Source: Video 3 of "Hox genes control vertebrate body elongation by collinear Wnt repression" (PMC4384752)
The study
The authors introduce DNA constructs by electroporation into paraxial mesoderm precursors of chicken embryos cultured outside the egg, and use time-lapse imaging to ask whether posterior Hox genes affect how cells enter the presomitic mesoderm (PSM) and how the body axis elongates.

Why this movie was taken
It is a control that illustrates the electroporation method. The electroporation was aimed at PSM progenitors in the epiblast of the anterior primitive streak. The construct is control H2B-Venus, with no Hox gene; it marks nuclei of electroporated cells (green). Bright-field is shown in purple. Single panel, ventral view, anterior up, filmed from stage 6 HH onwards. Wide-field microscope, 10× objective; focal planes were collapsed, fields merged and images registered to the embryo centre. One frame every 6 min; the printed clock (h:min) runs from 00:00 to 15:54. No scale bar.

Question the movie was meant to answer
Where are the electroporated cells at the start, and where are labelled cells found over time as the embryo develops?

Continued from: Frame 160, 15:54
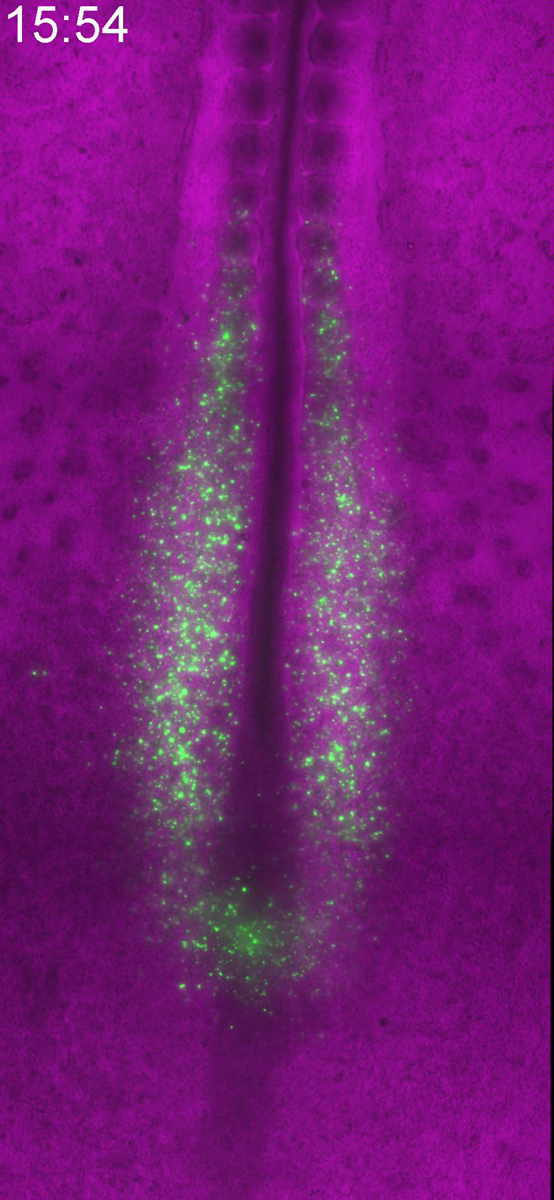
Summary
Progenitors in the anterior primitive streak supply mesenchyme to the PSM while the node regresses, the axis lengthens, and somites form from the older, anterior end. At 00:00 the H2B-Venus cells form one compact midline patch behind the probable node. The patch first lengthens. Scattered flanking nuclei increase by 02:18 and form a clear halo by 03:06, as expected for cells that ingress and spread laterally. Between about 04:06 and 06:06 the midline column shortens as its flanks fill, and the labelled cells form a horseshoe around the node.

From 08:06 the horseshoe grows along the axis and narrows by about 15% by the end, which fits node regression, continued export and convergence. About eight somite pairs form between 04:06 and 15:54, one roughly every 90 minutes, while the oldest pairs leave the field. The segmentation front sweeps back to the leading labelled cells at about 12:06; those cells do not gain on the older somites. Counting from the most anterior pair in view at 04:06, labelled cells lie in the tenth and eleventh pairs by 14:06 and in the twelfth by 15:54. A thinner midline patch remains behind the node, so labelled progenitors probably persist.

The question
The movie answers this clearly for position in the plane of view. The labelled cells start in a midline patch at the anterior streak, with few nuclei beside it (00:00). They flank the streak at 03:06, surround the node as early paired PSM at 06:06, and occupy long bilateral PSM arms by 12:06. At 15:54 they extend from the midline patch through the PSM to the newest somites, while the axial cord stays largely unlabelled.

It answers only partly for tissue layer and lineage. The collapsed wide-field view cannot prove that the starting cells were in the epiblast, time their ingression, or link individual progenitors to particular somites.

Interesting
1. The densest point of the node stays about two somite lengths ahead of the labelled column while the column shortens, and the dense tissue behind the node extends to meet the column by 06:06. The column's front may empty as fast as the node advances, perhaps because regressing axial tissue pushes progenitors aside [PMC11466625]. The constant gap is fairly certain, its cause is not. Tracking differently labelled node and streak cells would test this.

2. A sparse zone separates the dense arm bases from the patch by 15:54. Fewer labelled cells may be entering the PSM, through depletion of the labelled pool or H2B-Venus dilution. I am confident of the sparseness and unsure of the cause. A stable genomic reporter, cell counts and a second, later-photoconverted label would separate these.

3. Lateral spreading nearly stops after 06:06 and reverses slightly after 08:06 while lengthening continues. Cells may change their motility, or node regression and convergence may offset spreading. The switch is clear, the mechanism speculative; other work suggests that anterior streak cells are displaced by the node more than they migrate [PMC2435575]. Tracking nuclei relative to labelled extracellular matrix would separate active migration from tissue movement.

